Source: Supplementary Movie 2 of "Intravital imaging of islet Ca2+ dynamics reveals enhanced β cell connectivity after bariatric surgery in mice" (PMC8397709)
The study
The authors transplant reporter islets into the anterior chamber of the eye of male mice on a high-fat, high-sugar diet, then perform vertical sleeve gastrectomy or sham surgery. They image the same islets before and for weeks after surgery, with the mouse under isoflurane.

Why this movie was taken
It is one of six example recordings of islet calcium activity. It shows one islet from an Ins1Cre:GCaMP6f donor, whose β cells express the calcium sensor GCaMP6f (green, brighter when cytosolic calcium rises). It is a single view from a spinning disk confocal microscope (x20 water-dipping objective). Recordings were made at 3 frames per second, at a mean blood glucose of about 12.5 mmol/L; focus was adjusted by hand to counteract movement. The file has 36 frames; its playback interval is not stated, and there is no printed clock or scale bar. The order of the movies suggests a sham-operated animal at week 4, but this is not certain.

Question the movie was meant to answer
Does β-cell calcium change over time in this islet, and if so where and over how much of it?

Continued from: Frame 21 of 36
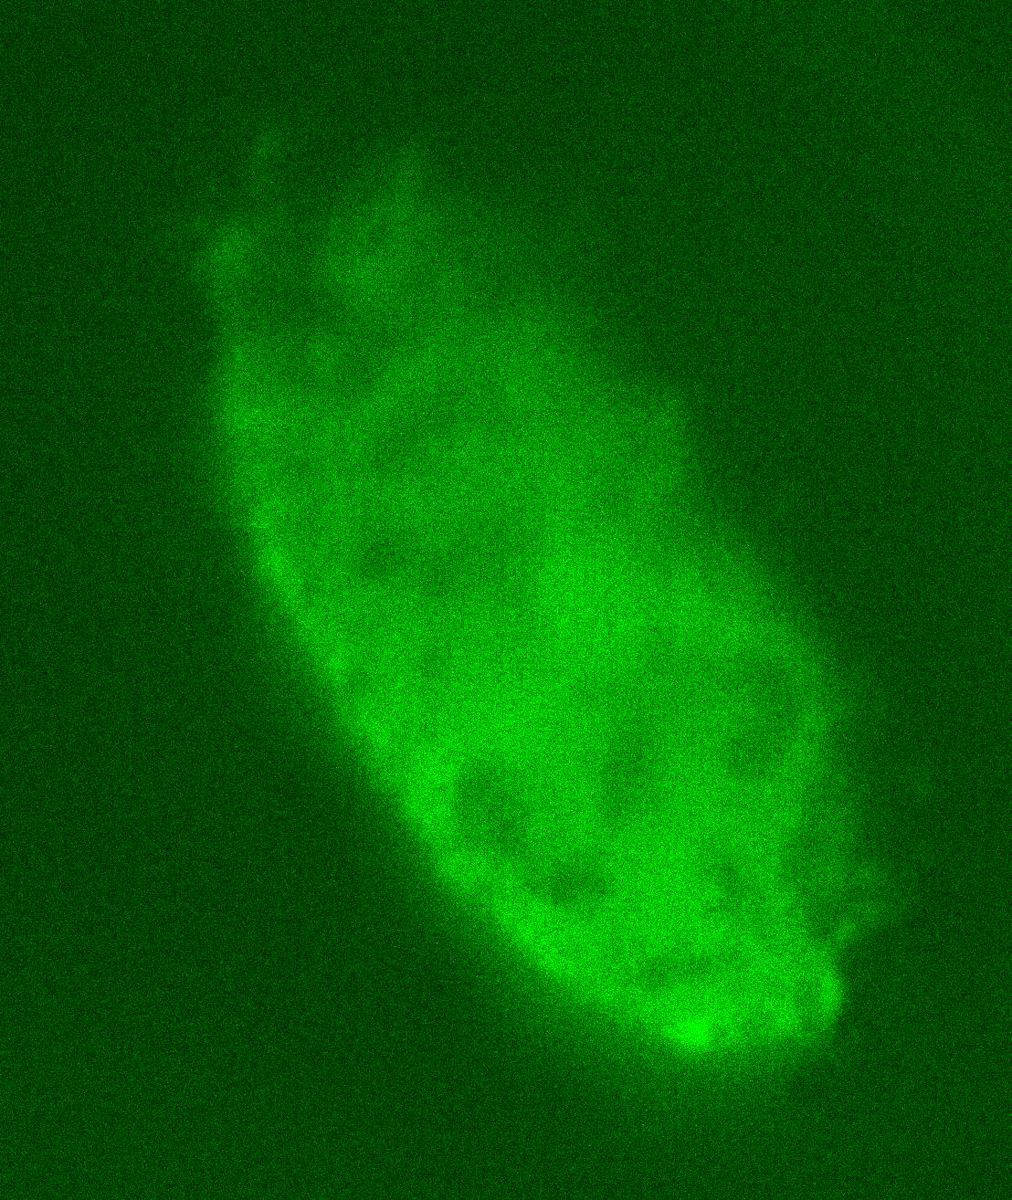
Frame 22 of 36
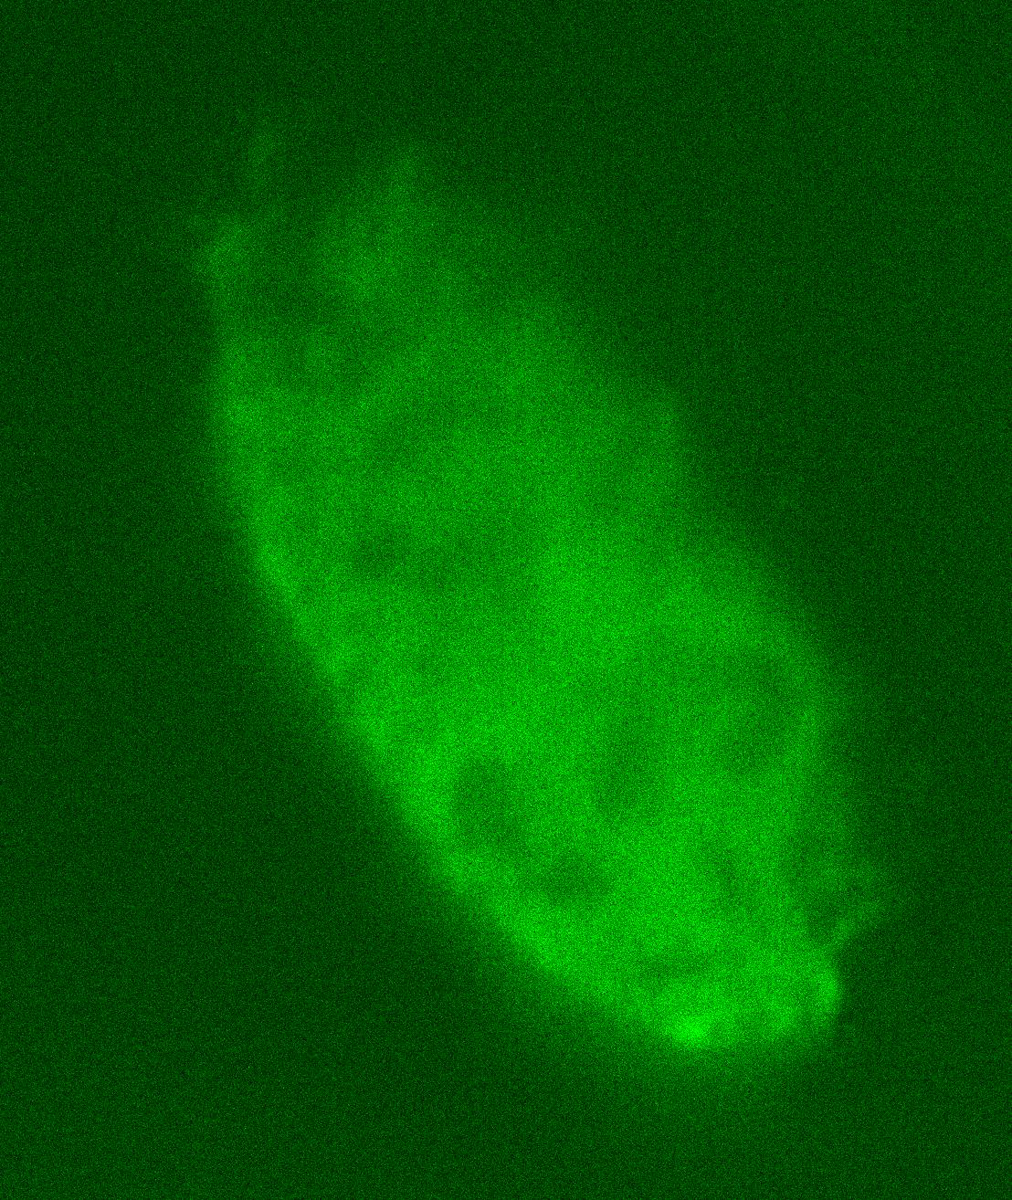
Β cells in the middle and lower islet keep lowering their calcium, for a second successive frame. GCaMP6f falls again across the broad interior, the band along the flank and the tissue between the gaps, and now stands about 40% above its starting level, while the upper third changes less, so the contrast between the two halves shrinks. The gaps stay open and in place. Earlier focus slips filled the gaps and brightened mid-islet, so this loss does not resemble them.

A fall that continues within the territory that brightened makes a subsiding regional response convincing. Probably the coupled cells have repolarised together, calcium entry has dropped, and pumps are clearing what remains; the sensor's own calcium release would also smooth the decline. Mid-islet cells have now lost about half of their frame 20 gain, whereas cells near the lower pole keep more of theirs, so the cells that rose highest are slower to come down. The bright lower-pole cell dims with its neighbours but still stands out, as it did before the response, consistent with more sensor. No front crosses the islet.

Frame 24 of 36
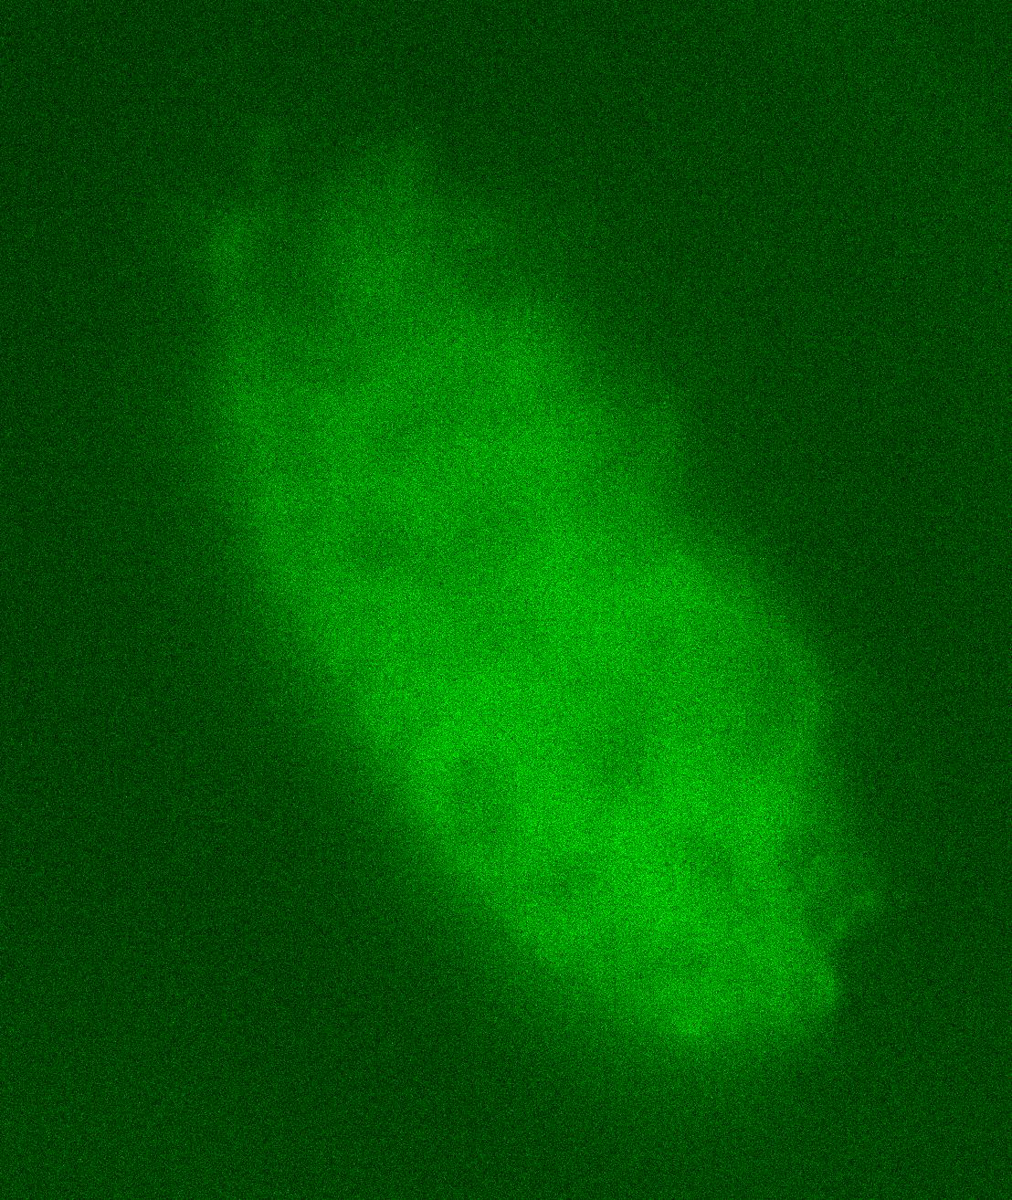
The fall in β-cell calcium in the middle and lower islet probably continues, but more slowly. With the vessel-like gaps and the margin still sharp at frame 23, GCaMP6f is again lower, though it remains about a third above its starting level. The coupled cells have probably repolarised, and pumps are still clearing the extra calcium; a fall that slows as it proceeds is what such clearance would give.

Frame 24 does not report calcium reliably, because the islet slips out of focus: the gaps partly fill, both flanks soften and the bright lower-pole cell fades along with its surroundings. That cell's fading is therefore not evidence of falling activity, and the slight brightening of the interior is not evidence of a new rise. The interior gains much less here than in the similar slip at frame 19, which suggests either that some of the earlier jump was real calcium or that the slips reached different depths.

The upper third stays near its starting level, and no front or newly active group appears.

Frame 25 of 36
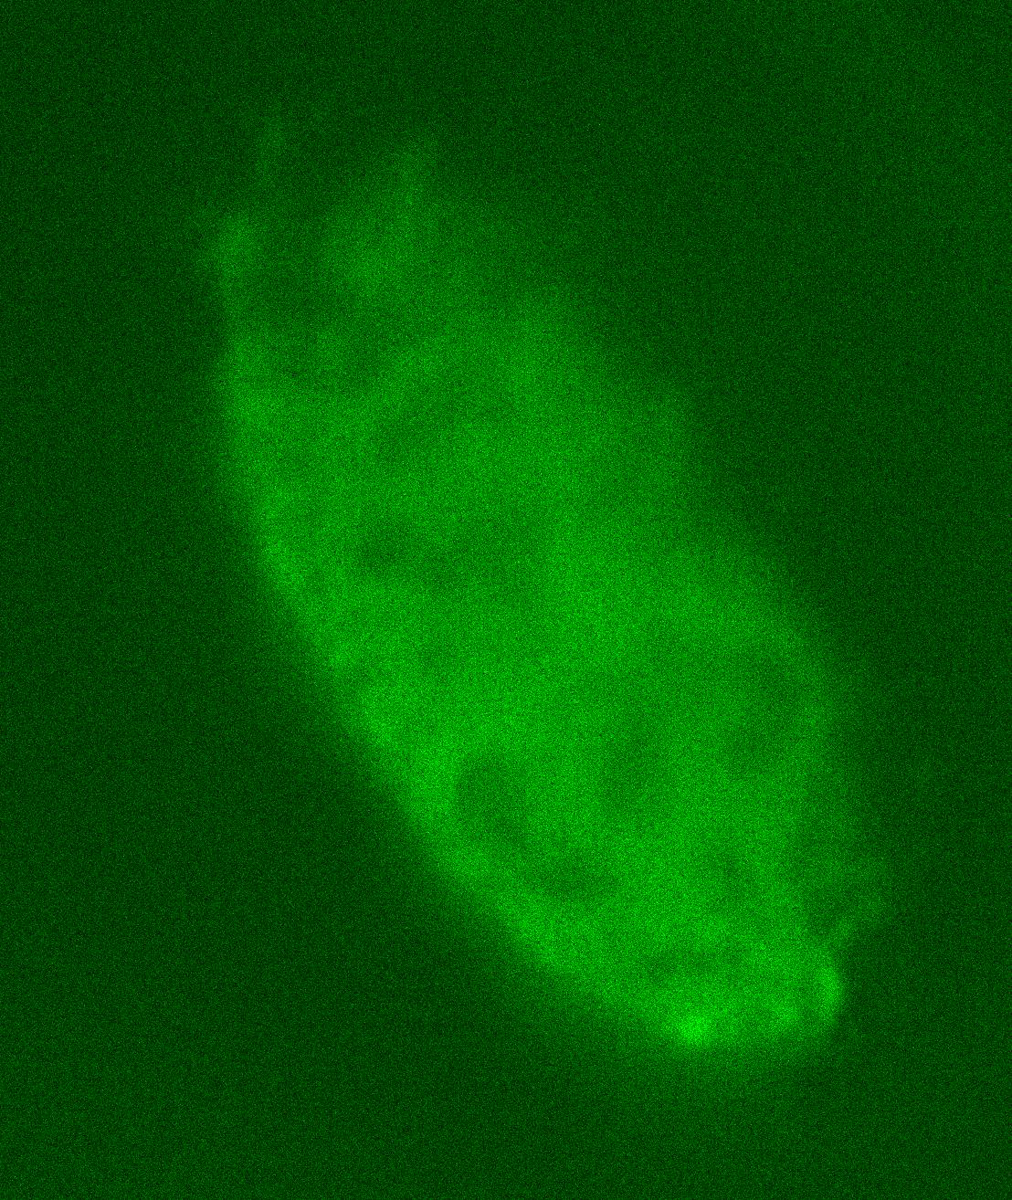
The β cells in the middle and lower islet are most likely still lowering their calcium, with no renewed rise. GCaMP6f dims across the broad interior just as the vessel-like gaps reopen, the flank cells sharpen and the bright lower-pole cell stands out again, which reverses the focus slip at frame 24. Compared with frame 23, however, when the islet was equally sharp, the interior is clearly dimmer: about 20% above its starting level instead of about 30%. The return of focus therefore hides a real further fall, as pumps go on removing calcium from cells that have probably repolarised.

The cells near the lower pole remain highest, about 30% above their starting level, as they were during the decline. Part of their brightness reflects more sensor or sharper focus, but part is probably calcium that has yet to be cleared. The interior is otherwise fairly even from the lower half to mid-islet, and no front or newly active group appears.

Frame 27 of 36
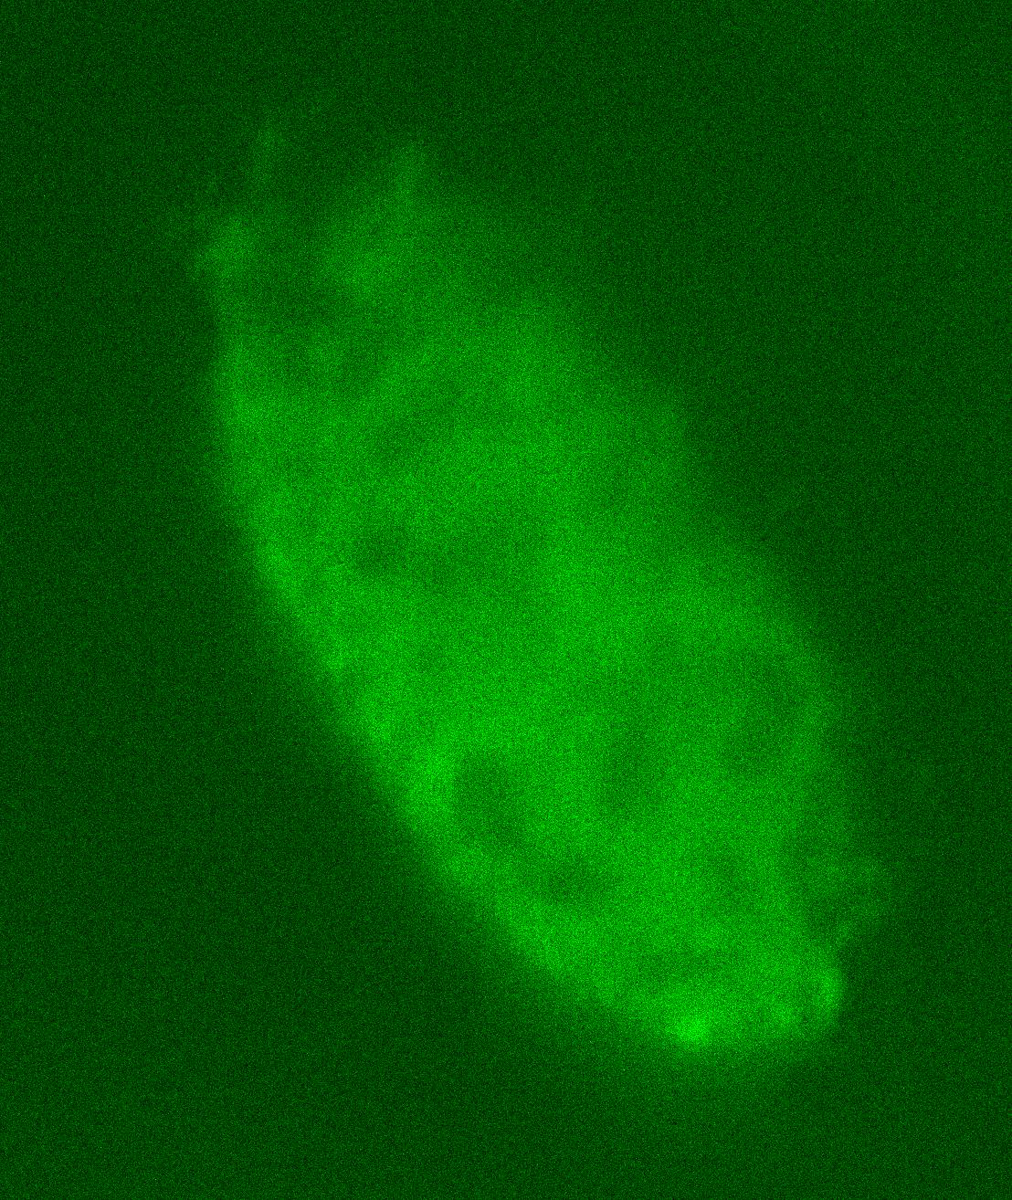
The β cells show no new calcium event; those in the middle and lower islet are still coming down slowly. GCaMP6f looks slightly brighter at frames 26 and 27, but the upper pole and the empty space around the islet brighten with it, so this is a change in illumination or detection and not cells edging up. Set against that shared change, the responsive cells go on falling, to roughly 15% above their starting level. The coupled cells have probably stayed repolarised while pumps remove the last of the extra calcium.

The islet also shifts slightly sideways, and the flank cells and the bright lower-pole cell soften a little while fine processes at the upper pole stay distinct, as a small tilt would produce. The vessel-like gaps remain open, so this is milder than the slip at frame 24. No front or leading cell appears.

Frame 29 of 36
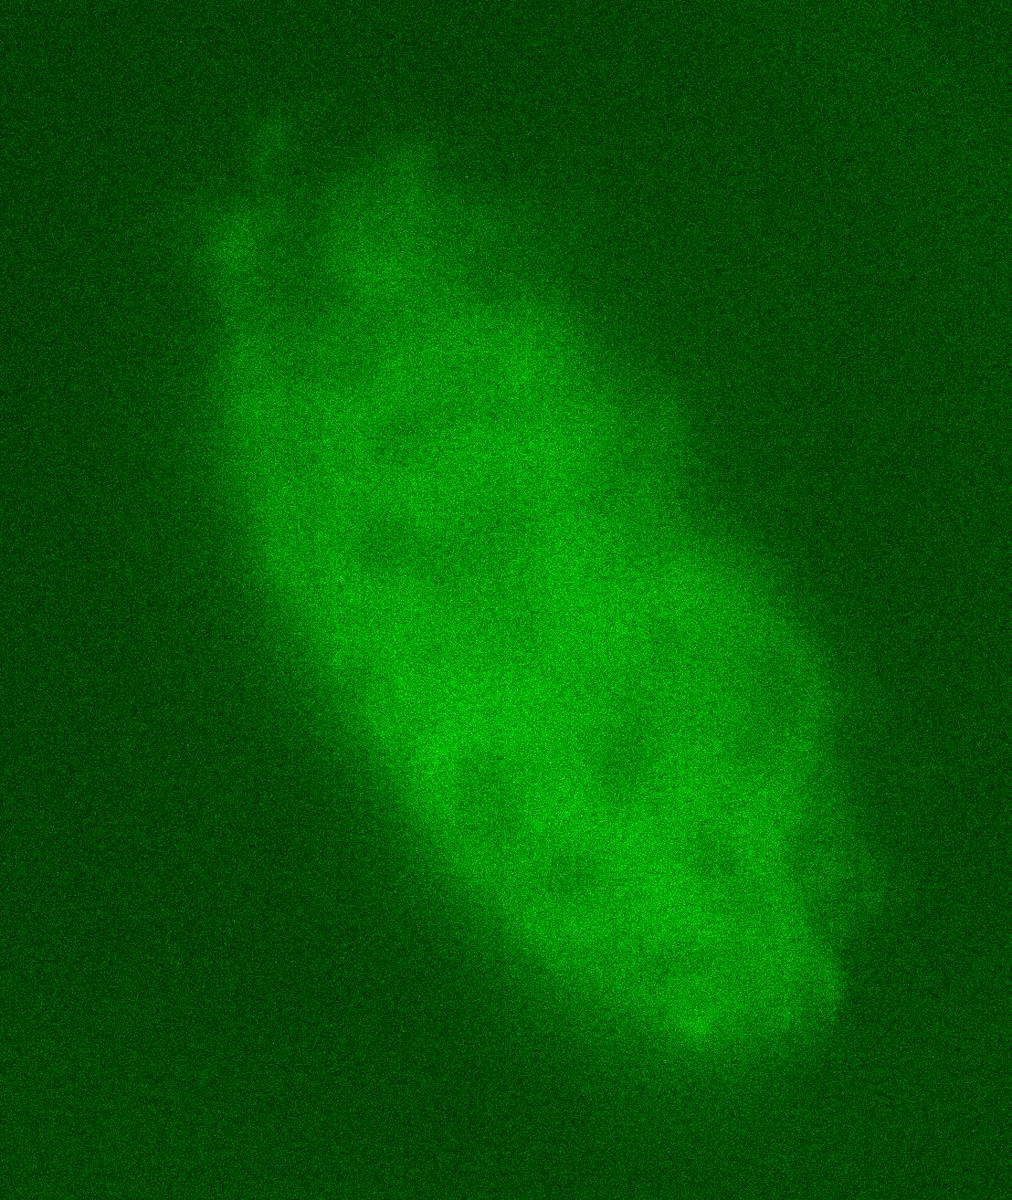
The β cells give no sign of a second calcium rise. With the vessel-like gaps and lower-pole cell still crisp at frame 28, GCaMP6f in the responsive half is only about a tenth above its starting level, so the shared fall is nearly complete and the coupled cells are probably close to their earlier balance of calcium entry and removal.

At frame 29 the islet slips out of focus again: the gaps partly fill, the flank softens, and the lower-pole cell fades while the interior brightens modestly. As in earlier slips, neither change is reliable evidence about calcium. These slips now recur every five or six frames (7, 13, 19, 24, 29), which points to the animal's breathing. If the file keeps the 3-per-second rate, that is roughly one breath every two seconds, somewhat slower than the 40–45 per minute used to define deep isoflurane anaesthesia in mice [PMC10769950]. The regional rise and fall that began at frame 10 outlasted several slips and was far larger than the few per cent that this one adds, so breathing does not explain it. The upper pole remains dimmer, and no front appears.

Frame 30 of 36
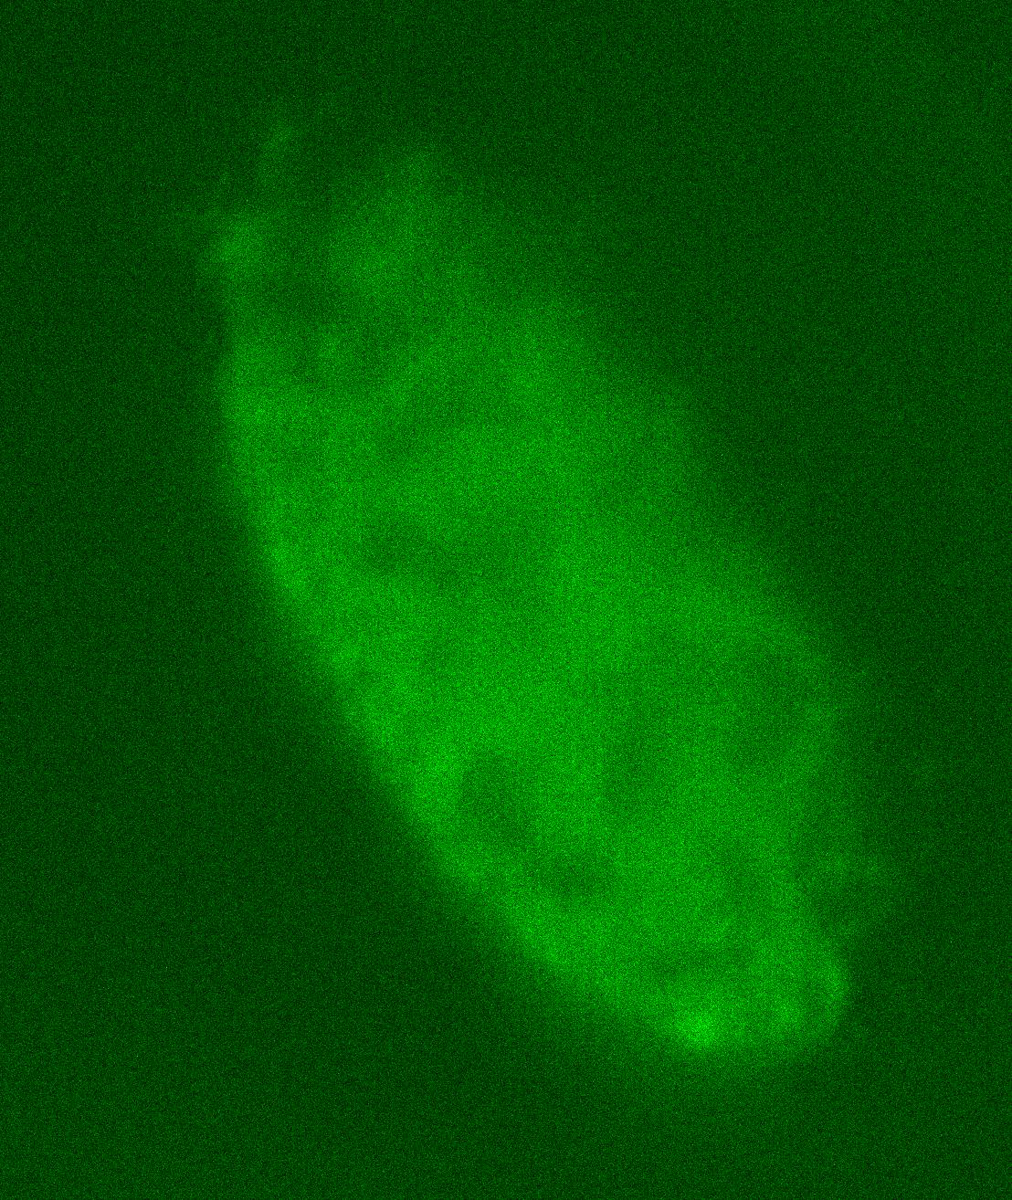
The β cells in the responsive half have most likely come down to a low, nearly steady calcium level, since nothing here points to a new rise. GCaMP6f dims across the broad lower interior just as the vessel-like gaps reopen, the flank cells sharpen and the lower-pole cell regains its contrast. Cells repolarising together could dim the interior, but they would not sharpen the gaps in the same step, and the upper pole and the empty space around the islet dim too. The islet returning to focus, under slightly weaker illumination or detection, explains most of the set; a small real fall could be hidden within it.

Recovery within one frame, as after the earlier slips, fits a brief breathing movement. It also confirms that the interior's gain at frame 29 was not the start of a second response. Back in focus, the responsive half is under a tenth above its starting level and barely outshines mid-islet, so the regional contrast of the earlier plateau has largely gone. The flank and lower pole remain brightest, probably through sharper focus or more sensor, and no group of cells or front stands out as newly active.

